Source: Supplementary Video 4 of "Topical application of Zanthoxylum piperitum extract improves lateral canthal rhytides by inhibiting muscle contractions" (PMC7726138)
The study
The authors set up two muscle contraction assays, one in co-cultured nerve-like and muscle cells and one in whole C. elegans, and use them to test cosmetic ingredients, including a plant extract and acetyl hexapeptide-8, a peptide with a short sequence of the synaptic protein SNAP-25.

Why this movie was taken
It is the treated example for the worm assay; Supplementary Video 3 is the untreated control. Wild-type (N2) young adults are in liquid. In the described protocol, worms are kept in the chemical in M9 buffer for 1 h at 20 °C, washed twice, moved to fresh M9 in a 24-well plate, left for 1 min and filmed on an EVOS FL Auto 2 microscope. Each body bend is counted as one muscle contraction, over 30 s. There is one panel, with no fluorescent marker described and no printed labels, clock or scale bar. The peptide concentration, frame interval and scale for this clip are not stated.

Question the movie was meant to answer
How do worms move in liquid after acetyl hexapeptide-8 treatment, and how often do they bend their bodies?

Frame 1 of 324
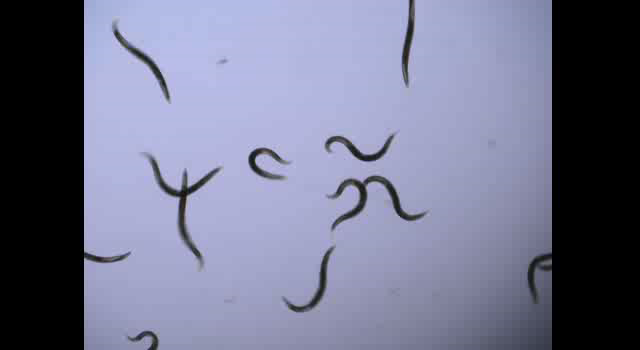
Each worm is a small neuromuscular machine. Body-wall muscle runs in dorsal and ventral bands beneath an elastic cuticle. In C. elegans generally, cholinergic motor neurons excite muscle on one side while GABA neurons relax the opposite side, and alternating this pattern along the body produces travelling bends. In liquid, untreated adults typically thrash with broad C-shaped bends at roughly two cycles per second. Transmitter release depends on SNARE proteins, including RIC-4, the worm's SNAP-25. Acetyl hexapeptide-8 is proposed to compete with SNAP-25 for a place in that complex, so less acetylcholine would reach muscle and bending should slow. Whether enough peptide crosses the cuticle or gut to reach neurons is not something this movie can show.

At this moment, the worms are at different points of bending, each apparently driven by its own circuit. One is folded into a deep C, several carry opposite bends along one body in an S, and others are nearly straight, perhaps passing between bends or pausing. The deep curves suggest that muscle can still shorten strongly on one side, so the animals do not look uniformly limp. One frame cannot separate active swimming from a held posture; bend frequency needs later frames, and any drug effect needs the untreated control.

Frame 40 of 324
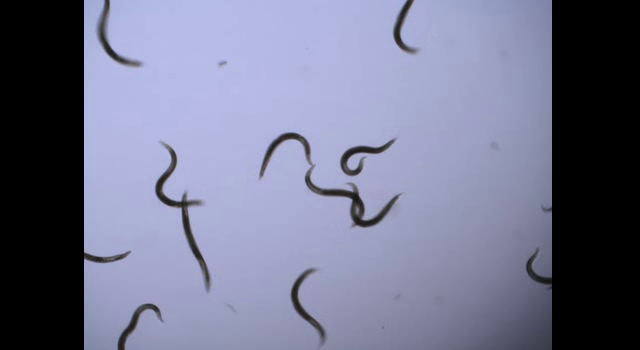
Most of these worms are actively swimming: their motor circuits keep switching contraction between the dorsal and ventral muscle bands. The animal at the upper left shows this best, coming back to the same bend about every 12 frames, while the worms around the centre pass through C and S shapes with little net travel. Such reversals need acetylcholine release strong enough to shorten one side, and probably GABA-driven relaxation of the other, so neuromuscular transmission is clearly not abolished. The left worm of the crossing pair curls one end into a tight loop, then opens into an S, so strong bending is still reversible.

One exception corrects my suggestion that every worm's posture reflected ongoing bending: the visible part of the animal at the left edge holds the same shallow curve throughout. It may be quiescent, damaged or dead; one still worm cannot be blamed on the peptide. The recording also skips ahead briefly in a few places, so cycle counts run slightly low, and without a frame interval slowing cannot be judged yet.

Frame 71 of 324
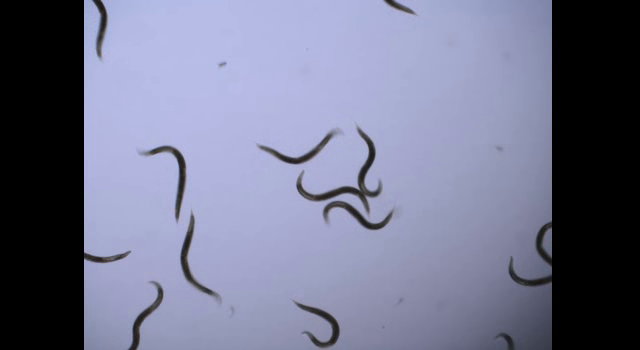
The swimming worms' motor circuits are running as steady oscillators, each at its own pace. The upper worm of the central group shows one clear cycle: its arch flattens into an S, reverses into a bend on the opposite side, passes through another S and returns to the arch after about 21 frames, then starts the same sequence again. The worm at the top right repeats its postures sooner, after roughly 15 frames, and the one at the top left sooner still, after about 13. With the peptide shared, this spread may reflect differences in uptake, age or physiology.

The lower worm of the left-hand crossing pair looks almost straight up to about frame 51, when its free end turns dark and blunt, as if bending toward or away from the viewer. It then bends in the plane of view, first near that end and later along more of its body. Its motor drive therefore need not be weak; part of its stroke was probably out of the focal plane. The left-edge worm remains still. Contraction and relaxation still alternate well in most animals, but without elapsed time and the control, these cycles cannot show slowing.

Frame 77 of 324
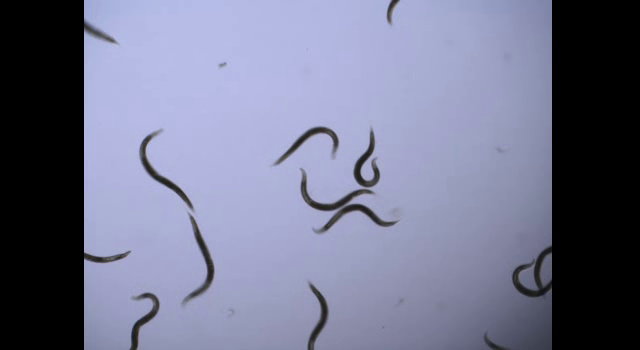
The motor circuits are sending bends along the body as travelling waves, not just flipping each worm from side to side. In the left-hand pair, the free end of each worm sweeps across first. A new opposite bend then forms just behind it and the older bend moves toward the end where the two worms meet. Swimming waves in C. elegans normally run head to tail, so the outer ends are probably the heads. In other work, proprioception by motor neurons helps pass bending from one body region to the next, and the ordered spread here suggests that this coupling still works after treatment.

The upper worm of the central group likewise turns its trough into an arch, starting from one end. These consecutive frames hide no extra bends, and its near half-cycle in six frames is broadly compatible with the earlier period estimate. The looped central worm changes less, holding and deepening its hook, while the left-edge animal stays still. Coordination is therefore preserved in several worms, but that does not exclude slower bending.

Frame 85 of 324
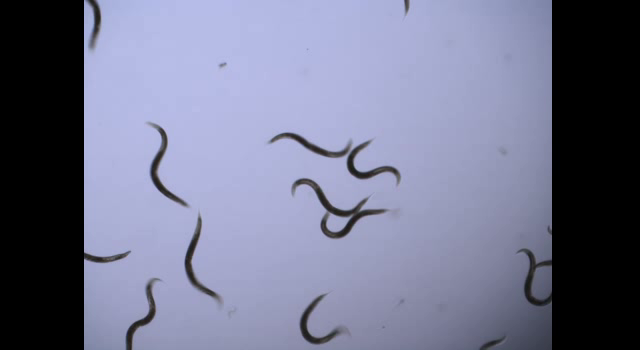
The swimming worms' motor circuits are starting new bends at one end while the older bends travel down the body. In the upper worm of the central group, the arch slides away from the end nearest its neighbour, which then curls the opposite way, leaving an S. In the pair now crossing at the centre, the waves run in the opposite direction across the dish, so a shared current cannot explain them; each worm is driving its own muscle.

The looped central worm now uncoils from its tip and bends that end the other way, so its hook was a phase of the stroke, not a locked contraction. The lower worm of the left-hand pair, nearly straight earlier, reverses its bend within these eight frames, which weakens my suggestion of weak motor drive further. Probably its earlier straightness was a pause or an out-of-plane bend. The lower worm of the central pair also curls one end deeply as its arch moves along.

Acetylcholine-driven contraction and relaxation therefore still alternate well in these animals. The left-edge worm stays still. Whether bending is slower than in untreated worms remains unresolved.

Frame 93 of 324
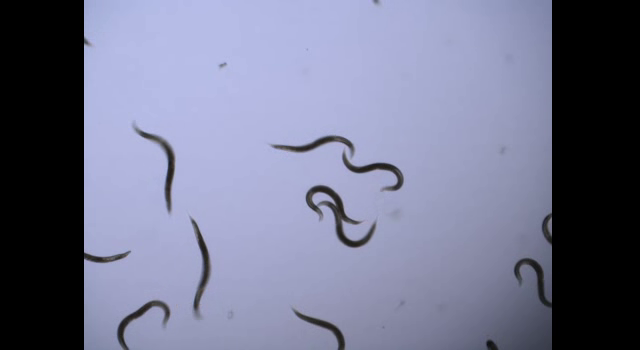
The motor circuits complete about half a swimming cycle in several worms over these eight frames, passing contraction to the opposite muscle band as each bend moves along. The upper worm of the central group goes from one S to roughly its mirror image: its trough slides away from the end nearest its neighbour, which swings over into a new arch. A full cycle would then take about 16 to 18 frames, shorter than the 21 counted between frames 41 and 62, so this worm's pace varies.

The lower worm of the left pair sweeps its free end across, and the new bend spreads to its midbody. The deep C at the bottom opens and reverses, so that strong contraction relaxed quickly. The central worm's right neighbour mainly deepens its end hook, probably because it cycles more slowly. The lower worm of the central crossing pair reverses its curled end.

The left-edge worm remains still. Without the frame interval and control, frames per cycle cannot reveal slowing.

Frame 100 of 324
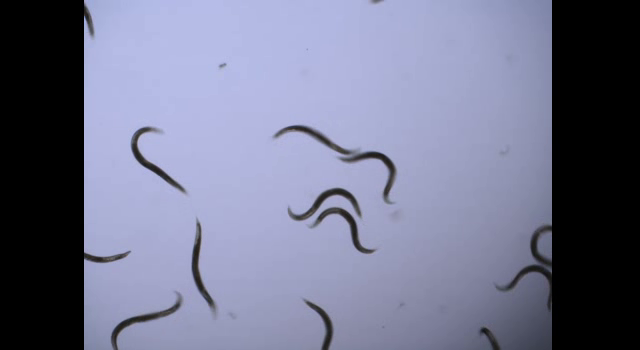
The swimming worms' motor circuits pass through roughly another half cycle, each worm relaxing the muscle on the inside of its old bend as the opposite band contracts. In the upper worm of the central group, the arch travels from the end nearest its neighbour to the far end, and the near end is just starting to turn the other way. Its posture has nearly returned to that of frame 85, which points to a cycle of about 17 frames. Its right neighbour holds its hook for several frames before opening it and flicking the tip outward, so it is cycling, perhaps with a slower or later stroke.

The crossing pair slide apart into nested arches, with both waves running the same way. Contact between close swimmers can synchronise strokes in other work, but one alignment cannot show that here. Both worms of the left pair reverse their bends, free ends first, while the left-edge worm stays still. The rhythm is regular, but its rate in seconds remains unknown.

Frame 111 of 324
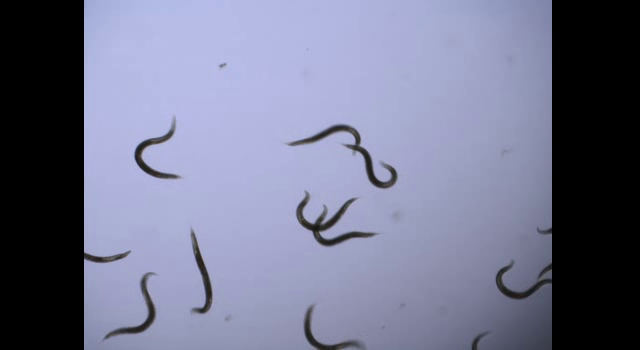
The motor circuits keep launching bends from the leading end, but the worms differ clearly in pace. The upper worm of the central group passes one trough along its body and is already bending the end nearest its neighbour the other way, more than half a cycle and in line with the 17-frame estimate. Over the same frames its right neighbour only deepens one hook from the free end, which supports my suggestion of a slower stroke. With both in the same medium, the difference probably lies in each worm's own physiology, uptake or swimming state.

The crossing pair relax their arches and form troughs almost together while overlapping again, so their strokes have stayed aligned for about half a cycle. Contact could be coupling them, but similar pace and chance remain possible.

The thin worm below the upper-left swimmer straightens, then bends mainly at its lower end, suggesting weaker or out-of-plane bending. The upper-left worm tightens into a C, then reverses its tip. The left-edge worm remains still.

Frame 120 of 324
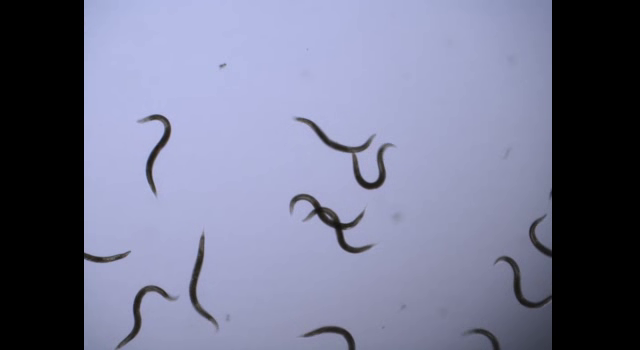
Nearly all the swimming worms' motor circuits pass contraction to the opposite muscle band in these nine frames, each new bend starting at the leading end while the old one moves back. In the upper worm of the central group, the arch travels to the far end and a trough replaces it, about half a cycle and close to the earlier pace. Its right neighbour opens its deep hook into a U and flicks its tip outward. Near frame 100 it flicked its tip from the opposite bend, an arch, so those 20 frames cover only half a cycle and this worm swims at roughly half its neighbour's pace.

The crossing pair turn their leading ends over almost together, staying aligned for another half stroke; this strengthens the case for contact coupling, but similar pace could still explain it.

The thin worm's reversal spreads from its lower end until its whole body curves shallowly the other way, so its bending is not mainly confined to that end, as I suggested. The left-edge worm remains still. Neuromuscular drive is sustained, but its rate per second is unknown.

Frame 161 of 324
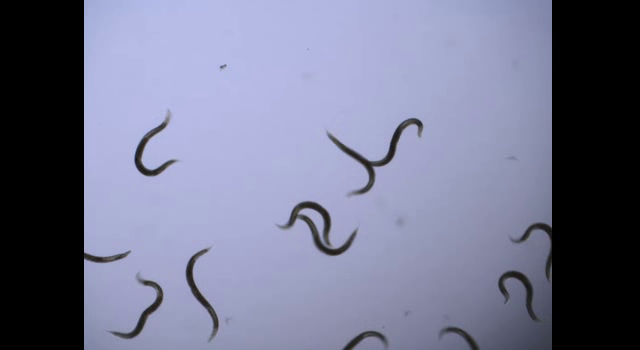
The motor circuits of two touching worms run at clearly different rates. The central group's right neighbour passes through one ordered cycle: its U opens, the tip hooks over into an arch, the tip reverses into the opposite hook, and the U returns after about 34 frames, followed by the same S. The upper worm's postures remain compatible with about 16 to 17 frames, so it swims roughly twice as fast.

The bodies of these two worms cross for much of the interval, yet they do not fall into step, so contact alone is not enough to synchronise strokes. The crossing pair also show opposing bends enclosing gaps, which weakens the case for contact coupling there. Variation in physiology or peptide uptake could underlie the different paces, but neither is visible here.

The rhythm also falters in single animals. The upper-left worm starts a hook at its upper end but keeps the rest of its body nearly straight from about frame 128 to 141, then withdraws the hook without passing the bend back; only afterwards do full reversals resume, reaching a broad C. The thin worm beside the lower-left swimmer holds shallow curves for long stretches. The left-edge worm stays still. Strong contraction persists, but a drug-related slowing cannot be separated from individual variation without the control.

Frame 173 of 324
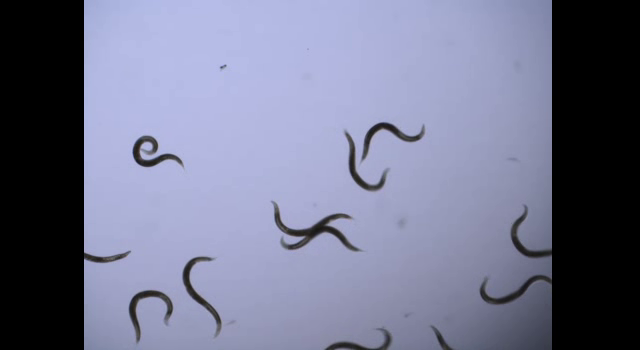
The upper-left worm's motor circuit contracts one side so strongly that its upper end curls past a C into a closed coil, while the other end bends the opposite way. The curl builds steadily and has not released by frame 173. This is probably one very deep stroke or an omega-like turn, as untreated worms also make. Coiling can arise when inhibition on one side is weak, but one coil shows neither that nor peptide action. It does argue against a severe loss of excitatory drive in this animal.

The upper touching pair separates while keeping different paces. The left worm's lower end reverses and its old C travels up and off the body, about half a cycle, whereas the right worm holds its hook before flipping its tip. In the overlapping pair below, both waves run the same way but the lower worm's tip turns later, further weakening contact coupling.

At lower left, one worm's S becomes an arch while its neighbour barely deepens its S, so pace varies widely. The left-edge worm stays still.

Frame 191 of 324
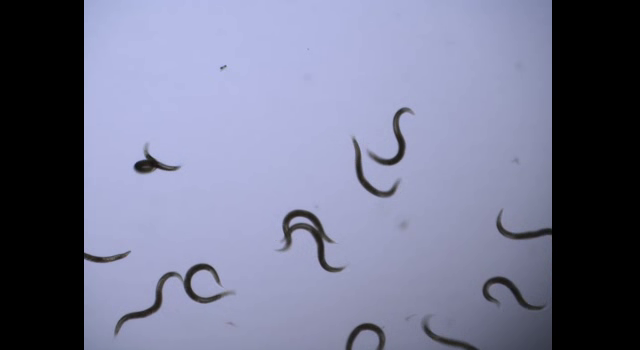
The upper-left worm's motor circuit holds contraction on one side while others reverse theirs. Its coil tightens, a tip starts to show beyond the turns from about frame 181, and the whole coil then tilts until it is seen edge-on near frame 189, with the free end standing clear of the loop by frame 191. Lasting more than a fast swimmer's full cycle, this looks less like the single deep stroke I suggested and more like an omega-like turn or held coil. The tip is escaping, but the bend has not reversed. Probably excitation persists on the inner side, though the cause, including any peptide effect, is not visible.

In the upper pair, the left worm goes from a J through an arch and back in about 18 frames, while its neighbour completes roughly half a cycle, supporting the twofold difference in pace. In the overlapping pair, the lower worm forms its arch about six frames after the upper, so they share a similar rhythm with a lag.

At lower left, one worm's leading end completes roughly a cycle while its neighbour only deepens a C. The left-edge worm stays still.

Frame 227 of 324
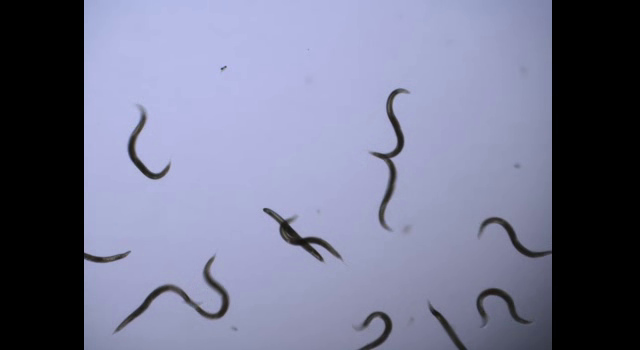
The upper-left worm's motor circuit releases its prolonged contraction and resumes alternating. Its coil becomes a hairpin, then an S, and by frame 221 a broad C, whose upper end is bending back the opposite way by frame 227. This supports an omega-like turn over a locked coil, and shows that strongly shortened muscle can still relax.

Cycle lengths are now clearer. In the upper pair, the slower worm returns to its starting S after 36 frames, while the lower worm repeats its J after 18, confirming the twofold difference. The lower-left swimmer and right-edge worm repeat after roughly 24 frames, and the closed ring beside that swimmer opens into an S, so its slow stroke was also reversible.

In the overlapping pair, one worm curls tightly, then looks almost straight with a blunt end, probably because its bend turned out of plane rather than because drive failed. The left-edge worm stays still. Individual pace varies widely, so judging the peptide needs whole-population counts against the control.

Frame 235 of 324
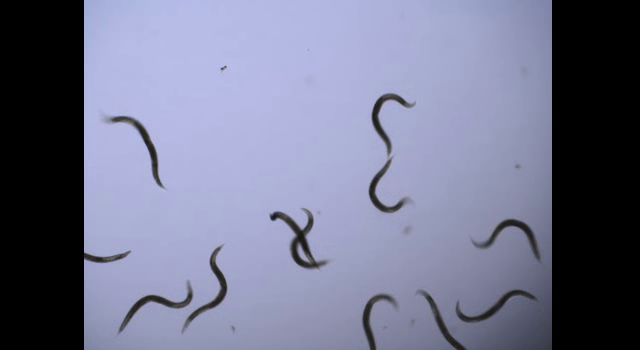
Most swimmers' motor circuits pass contraction to the opposite muscle band during these eight frames, and the upper-left worm is back in this rhythm after its coil. Its upper end swings over into a new arch while the old C moves down and off the lower end, which further supports an omega-like turn rather than lasting failure to relax.

In the upper pair, the lower worm's new bend spreads up from its free end to form a J, about half a cycle. The upper worm mainly deepens its arch and flicks its tip outward, so the difference in pace persists although their tapered ends, probably tails, still meet.

In the overlapping pair, the straight worm's blunt end darkens and turns over before its body curves in the plane of view. This strengthens the out-of-plane explanation and argues against lost motor drive. The bottom-right worm only moves its arch back while a new trough starts at its leading end; its last half cycle took about 16 frames, so it is another slow swimmer. The left-edge worm stays still, and slowing remains untestable without the control.

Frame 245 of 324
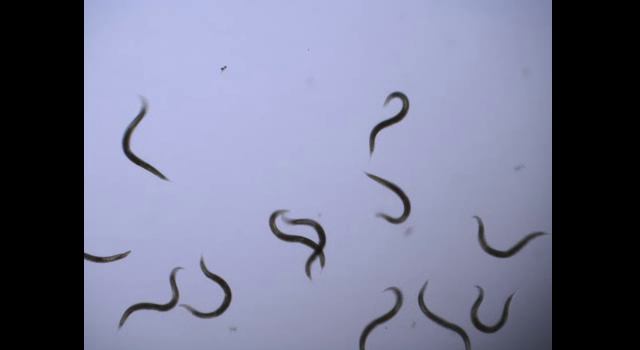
The motor circuits keep handing contraction from one muscle band to the other, and the upper-left worm is alternating briskly again. Its arch straightens within two frames and becomes a C by frame 240, and its leading tip is already reversing by frame 245. The earlier coil therefore left no obvious lasting deficit.

In the upper pair, the lower worm's J becomes the opposite J in ten frames, matching its 18-frame cycle. The upper worm only turns its leading end into a new hook while the old bend moves back. Their tapered ends separate, and the difference in pace remains.

In the overlapping pair, the formerly blunt end extends and curls in plane, supporting an out-of-plane bend rather than lost drive. The right-edge worm completes about half a cycle, but the bottom-right worm only deepens its trough into a U, as expected from its slow stroke. The left-edge worm stays still. Bending remains strong, but slowing needs the control.

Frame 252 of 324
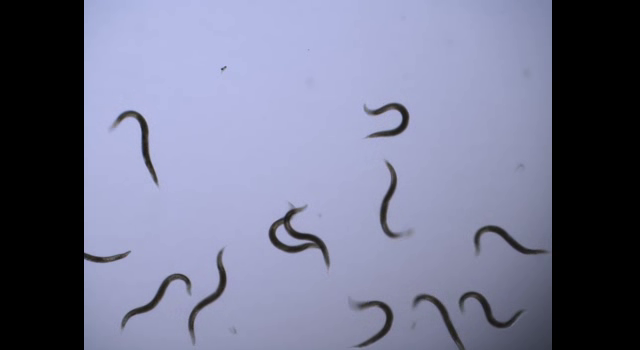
The motor circuits begin the next bend at the leading end while the previous one still occupies the midbody, so both muscle bands are active at once in different regions. The upper-left worm shows this: its upper end swings over within about four frames and then curls further, while the old C shrinks toward the tail.

In the upper pair, the slower worm's hook becomes a U and its tip flicks outward, 17 frames after its last such flick near frame 235; this fits a half cycle of its 36-frame rhythm. The overlapping pair's leading tips reverse about six frames apart, so their earlier lag persists despite contact, which suggests similar rhythms without tight coupling.

The bottom-right worm finally turns its leading end over while its trough moves back, confirming a slow stroke. The lower-left neighbour likewise passes its C along, leaving an S. The left-edge worm stays still. Coordination remains intact, but slowing still requires timed counts against the control.

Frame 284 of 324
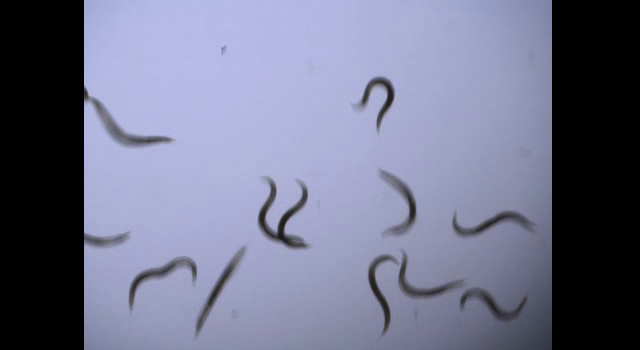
The motor circuits keep their individual rhythms. The upper pair's slower worm goes from a U with its tip flicking outward to the mirror-image C by frame 268, then back to the U by frame 284. That is about 32 frames, close to the earlier 34 to 36, while the worm below still cycles in about 16 to 21. The overlapping pair nearly repeats its nested postures after 27 frames, as does the bottom C-shaped worm, and the right-edge worm after about 25. Each pacemaker, where judged, is therefore fairly stable.

Two lower worms straighten. The one touching its right neighbour's tail bends again by frame 276, so its drive had not failed. The lower-left one looks straight from about frame 272 on, with a blunt dark end and its shortest outline near frame 276, probably because it bends out of plane. In other work about 30% of wild-type swimmers mix such left-right bends into their usual strokes (PMC12593005). The upper-left worm makes shallower bends while moving left.

The left-edge worm shifts only with the whole field and keeps its shape, so it is still not swimming. Slowing needs the control and a time scale.

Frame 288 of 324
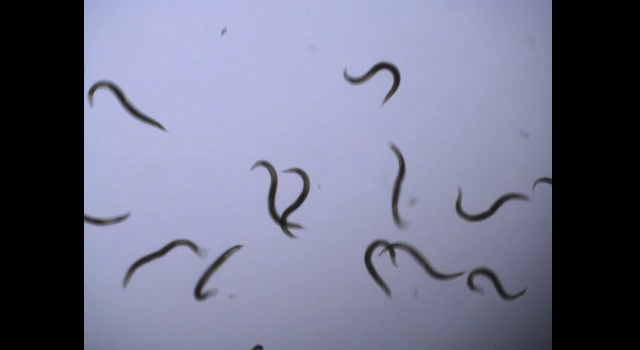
The motor circuit of the straight lower-left worm is driving a bend in the plane of view again. Its blunt lower end darkens within a frame and then folds into a hook while the rest of the body stays fairly straight. That fits a bend rotating into plane, though a pause that ended with a new stroke is also possible. Either way, its straightness was not lasting loss of motor drive.

Elsewhere, new bends form at the leading ends while the older ones persist behind. The upper pair's slower worm turns its outward flick into a trough ahead of its arch, and the worm below has already swept its C into a shallow S, so the difference in pace holds. The two central worms with crossing tails curl their free ends over almost together. The upper-left worm builds an arch at its front as its old bend flattens.

The whole field shifts, and the left-edge worm moves with it without changing shape. Four frames cannot show slowing.

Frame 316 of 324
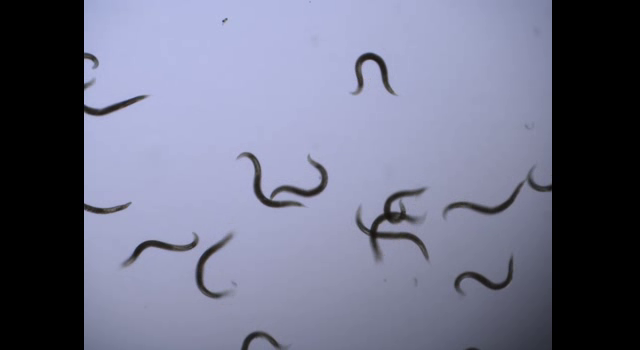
The motor circuits keep their rhythms, and one brief loss of visible bending now has a better explanation. The lower-left swimmer turns into a straight, blunt-ended rod from about frame 290 to 303 and shortens to roughly 60% of its length, then lengthens, arches and flicks its tip by frame 316. Foreshortening points to a bend or tilt out of the focal plane, so in-plane counts could miss some of its strokes. Its right neighbour, straight earlier, now reverses its bend repeatedly.

The upper slow worm sends its trough back while its leading tip curls over, returning to the arch with an outward flick 32 frames after frame 284. The central tail-crossing pair nearly repeats its leading-end postures after 28 frames. The faster worm below the slow one swims into the overlapping pair at lower right, yet all three still change shape, so contact does not visibly arrest bending.

The upper-left worm keeps alternating at the edge of the field, partly out of view; the left-edge worm stays still. Sustained pacing shows working neuromuscular drive, but not whether it is slowed.

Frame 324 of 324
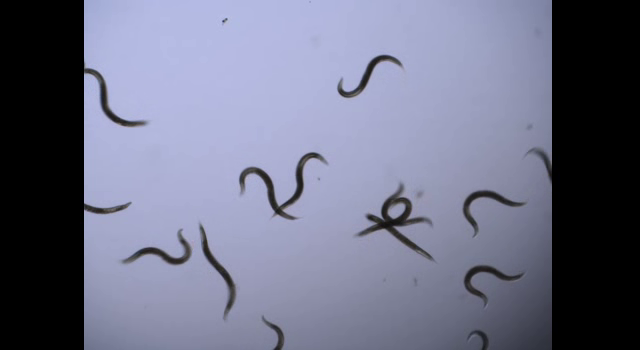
The motor circuits are still passing contraction between muscle bands as the clip ends, with new bends starting at the leading ends. The upper slow worm's outward flick grows into a trough while its arch moves back, leaving an S after eight frames. Over the same time, the bottom worm turns its arch into an opposite bend, and the lower-left swimmer's neighbour relaxes a C into a shallow S, so pace still varies.

In the central tail-crossing pair, the right worm reverses its tip while the left deepens its arch. The two worms at the right form nearly matching hooks without touching, so aligned strokes can arise without contact. In the overlapping group, one worm curls into a ring and another shows a blunt dark end, probably an out-of-plane bend.

The upper-left worm comes further into view as an S. The left-edge worm never bends. Neuromuscular transmission therefore still supports strong, reversible swimming after treatment; partial slowing remains possible but needs timed counts against the control.

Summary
Swimming worms alternate contraction between dorsal and ventral body-wall muscle. In C. elegans generally, acetylcholine excites one side while GABA relaxes the other, and neural and proprioceptive coupling helps spread bends along the body. Here, most treated worms kept reversing C and S bends throughout frames 1–324. New bends formed at one end, probably the head, while older bends moved toward the other (frames 71–100).

Each worm kept its own pace. A full cycle took about 12–13 frames in the fastest worm, seen only early at the upper left, 16–21 in another fast swimmer, 22–28 in several others and 31–36 in at least three slow ones. Some rhythms faltered: one worm stalled in a half-made hook (frames 128–141), later tightened into a coil by frame 173, held it past frame 191, then opened it and resumed alternating by frames 221–245. Some worms briefly looked straight and blunt-ended, probably because they bent or tilted out of focus (frames 49–51, 221–235, 272–278, 290–303). One partly visible worm never bent. Excitation, relaxation and coordination therefore still worked in nearly all animals.

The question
The movie shows clearly how treated worms move: strong, reversible bends travel along the body, with little net travel in many animals (frames 71–100, 235–252, 316–324). Its bending rate can be read only in frames. At the measured paces, most worms would complete about 9–20 full cycles in 324 frames, and the fastest about 25, each cycle containing one bend to each side. In the untreated clip, Supplementary Video 3, almost every swimmer whose rhythm could be followed needed only about 9–12 frames per cycle, or roughly 27–36 cycles in 324 frames. The typical treated worm, near 24 frames, therefore bent at less than half the untreated rate per frame.

If both clips have the same frame interval, this is clear slowing, as expected if less transmitter is released. That condition is not stated, and both recordings skip briefly in places. One clip of each also cannot separate the peptide from batch, age or handling, nor show that it reached its proposed SNARE target. Transmission is slowed at most, not abolished.

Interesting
Treated worms bent more slowly but also more deeply. Absolute bending summed along the body was typically about 3.4 radians, against 2.6 in the untreated clip, though motion blur may flatten the fast worms slightly. Simple weakening of muscle drive would be expected to make bends shallower. In other work, C. elegans makes slower, shorter waves in viscous fluid (PMC4277086), and mutants lacking GABA transmission swim more slowly but with smaller amplitude (PMC7986531). A changed gait, or residual viscosity after washing, is therefore possible. Swimming treated worms in fluids of known viscosity, and testing the peptide on SNAP-25 (ric-4) mutants, would separate these.

Two neighbouring worms differed about twofold in pace, and the slow one stayed slow from frame 120 to 316. I am fairly confident of the difference, but its cause could be age, health, swimming state or peptide uptake. Tracking individuals before and after treatment, with labelled peptide and controls, would separate these.

Contact did not force synchrony. Touching worms kept different rates (frames 120–161) or a lag of about six frames (frames 191, 252), while separate worms sometimes matched shape (frame 324). Tight mechanical coupling seems unlikely here, though weak coupling is possible. Phase analysis against distance would test it.

Neither the prolonged coil (about frames 171–203) nor the still worm can be pinned on the peptide: the untreated clip also has a worm that coils and uncoils and another that hardly moves. The coil was probably an omega-like turn. Comparing how often coils occur in many treated and untreated worms, with calcium imaging of both muscle bands, would show whether treatment changes them.

